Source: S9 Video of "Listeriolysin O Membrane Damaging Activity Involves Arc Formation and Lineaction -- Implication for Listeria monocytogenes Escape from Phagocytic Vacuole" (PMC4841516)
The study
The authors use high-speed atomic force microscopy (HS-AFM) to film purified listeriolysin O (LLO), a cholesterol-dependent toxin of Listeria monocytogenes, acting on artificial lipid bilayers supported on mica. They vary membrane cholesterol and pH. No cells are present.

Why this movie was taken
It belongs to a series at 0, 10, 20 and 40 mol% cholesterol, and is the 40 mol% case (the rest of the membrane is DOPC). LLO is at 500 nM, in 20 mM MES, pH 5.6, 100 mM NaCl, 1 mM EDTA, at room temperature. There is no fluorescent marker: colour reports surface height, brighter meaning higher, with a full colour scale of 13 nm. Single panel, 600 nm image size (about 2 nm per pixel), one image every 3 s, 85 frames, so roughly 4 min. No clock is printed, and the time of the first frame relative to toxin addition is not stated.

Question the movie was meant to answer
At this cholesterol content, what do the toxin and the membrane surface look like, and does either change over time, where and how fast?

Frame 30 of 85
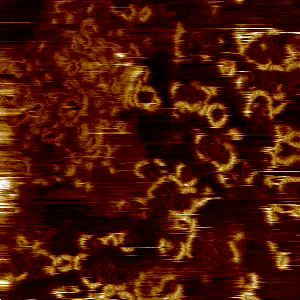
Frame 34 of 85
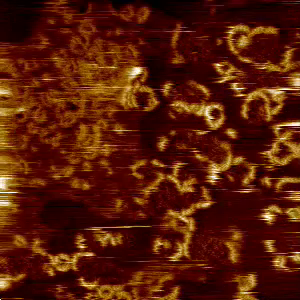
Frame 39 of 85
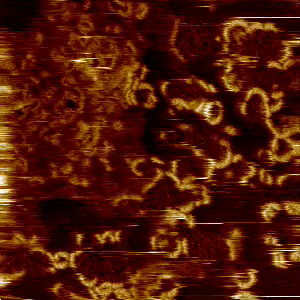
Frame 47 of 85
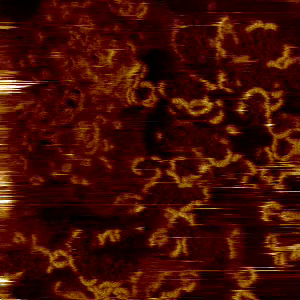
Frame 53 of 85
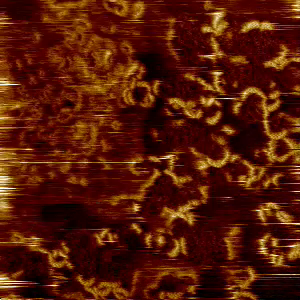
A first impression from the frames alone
The shared wall of a ring becomes unusually high before the ring opens. Seen: the ring is uniform in height for most of the first 90 s. From about frame 34 its neighbour-facing wall becomes one of the brightest spots on the arc-bearing ground. It stays bright through frames 37, 39 and 41, fades by 44, and the ring is open by 46-47. The notes describe the opening but not this rise at the same contact. Known: prepores stand higher than inserted pores. Inference: toxin may have piled up on or wedged into the contact, or the two oligomers may have been forced upright or overlapped before exchanging subunits. The spot would then be a strained intermediate of ring opening. The far wall stays at normal height, so the general brightening of frame 34 does not explain it. A loosely held particle or tip feedback at a moving contact remains possible.

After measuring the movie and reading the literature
Toxin ring rises at contact, then opens there
In one of three toxin rings or loops seen to break open on an artificial membrane, the side touching a neighbouring toxin piece stood about one and a half times taller for half a minute before the break; what caused the rise, and whether it caused the break, is untested.

What is missing comes first. The movie holds one scan direction and no calibrated heights, so loose material on the contact cannot be separated from toxin standing up. The test of a general link came out against it: of three ring or loop openings checked, one was preceded by a rise, and of two rises found, one was followed by opening.

The single event is real. Listeriolysin O stands about 11 nm tall before insertion and about 7 nm afterwards (source paper). One mid-field ring touches the end of a short oligomer. For 100 s its wall has ordinary, pore-like height. Between frames 33 and 34 the wall facing the neighbour jumps from 0.50 to 0.74 of the colour scale and stays at 0.60-0.82 until frame 43. The general brightening of frame 34 is about ten times too small to explain it, and objects on the same scan lines do not rise. In a drift-corrected search of about 9,755 overlapping wall windows, only this contact and one other spot rose and stayed up. The first reader needs two amendments: the neighbour's tip rises too, and the ring opens at frames 44-46.

The ring also narrows from about 32 to 25 nm while the contact is tall, and recovers at frame 43, just before breaking. Landmarks keep their spacing within about 2 px. The height sum of ring and neighbour rises by about a quarter with little change in footprint, then falls below its start. A closed ellipse forms briefly on the neighbour's side.

I slightly favour a jammed contact that stood up or overlapped and then let go (about 40%). A patch of extra toxin or expelled lipid that came and left is almost as likely (about 35%): the spot is jittery, suilysin work reads high features as ejected lipid, and the second tall spot simply faded. The lower and upper-right loops broke with walls never above 0.52 for long. Load, subunit exchange and cause are therefore untested, and nothing is claimed beyond this ring. No matching case was found in the 20% cholesterol movie.

The paper does not report it. Fig 3c seems to show this ring, but only while intact; Figs 4 and 7 do not show it. The nearest paper opened shows streptolysin O oligomers associating and dissociating after insertion. What remains new is one contact rising before its ring opens.

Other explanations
1. A patch of toxin or expelled lipid sat on the contact for about 30 s and left; opening independent. About 35%. For: one-frame onset, jitter, height sum ending below baseline, openings elsewhere without a rise, a second tall spot that just faded; suilysin work interprets high features as ejected lipid (PMC4381977). Against: confined to two wall outlines, ring narrows at the same time.
2. A new prepore oligomer docked and inserted, driving the opening. About 12%. For: height falls as the ring opens; SLO rings can break during insertion. Against: no lasting gain in outline (skeleton 98 to 82 px, noisy).
3. Tip feedback or scan artefact. About 10%. For: serrated wall, one scan direction only. Against: lumen-side half-width 3-4 px before and during, same-line objects unchanged, lasts 10 frames.
4. Reversal of inserted toxin to prepore. About 2%: only the opposite order is described in the papers read.
5. Global brightening. About 1%: 0.03 in frame 34 only.

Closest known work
Nearest opened: PMC9884259 (passages), streptolysin O by HS-AFM. Same: related toxin, pore-state oligomers bind to form rings and associate and dissociate, prepore rings break on insertion, heights 10-12 and 6-8 nm. Left as new: one contact that rises from pore-like to taller before the ring opens there.
PMC4381977 (opened, passages), suilysin. Same: interlocked arcs, about 10.5 and 7.5 nm assemblies, high features read as ejected lipid. Differs: inserted assemblies stable, no rise then opening.
PMC9418332 (opened, passages), perforin-2. Same: a subunit beside a ring-opening site gains height. Differs: normal upward transition of that protein, seconds or less, no neighbour contact.
PMC4841516 (source, opened).
Not opened, search openings only: PMC4714976 (force pushes PFO prepores down), PMC5381700 (LLO pore plasticity).

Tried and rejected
- General rule 'rise precedes opening': rejected for this movie as a requirement (1 of 3 openings) and unsupported as a predictor (1 of 2 rises).
- Global brightening: rejected. Lumen-side feedback tail: not found. Whole-field compression: landmarks move nearly rigidly.
- My sector tracker failed on the left ring (near-background values), so its staying closed was judged by eye. Two other ring-like assemblies show no comparable rise (max 0.49, 0.46).
- Not possible: trace/retrace, calibrated nm heights, a second 40 mol% movie.

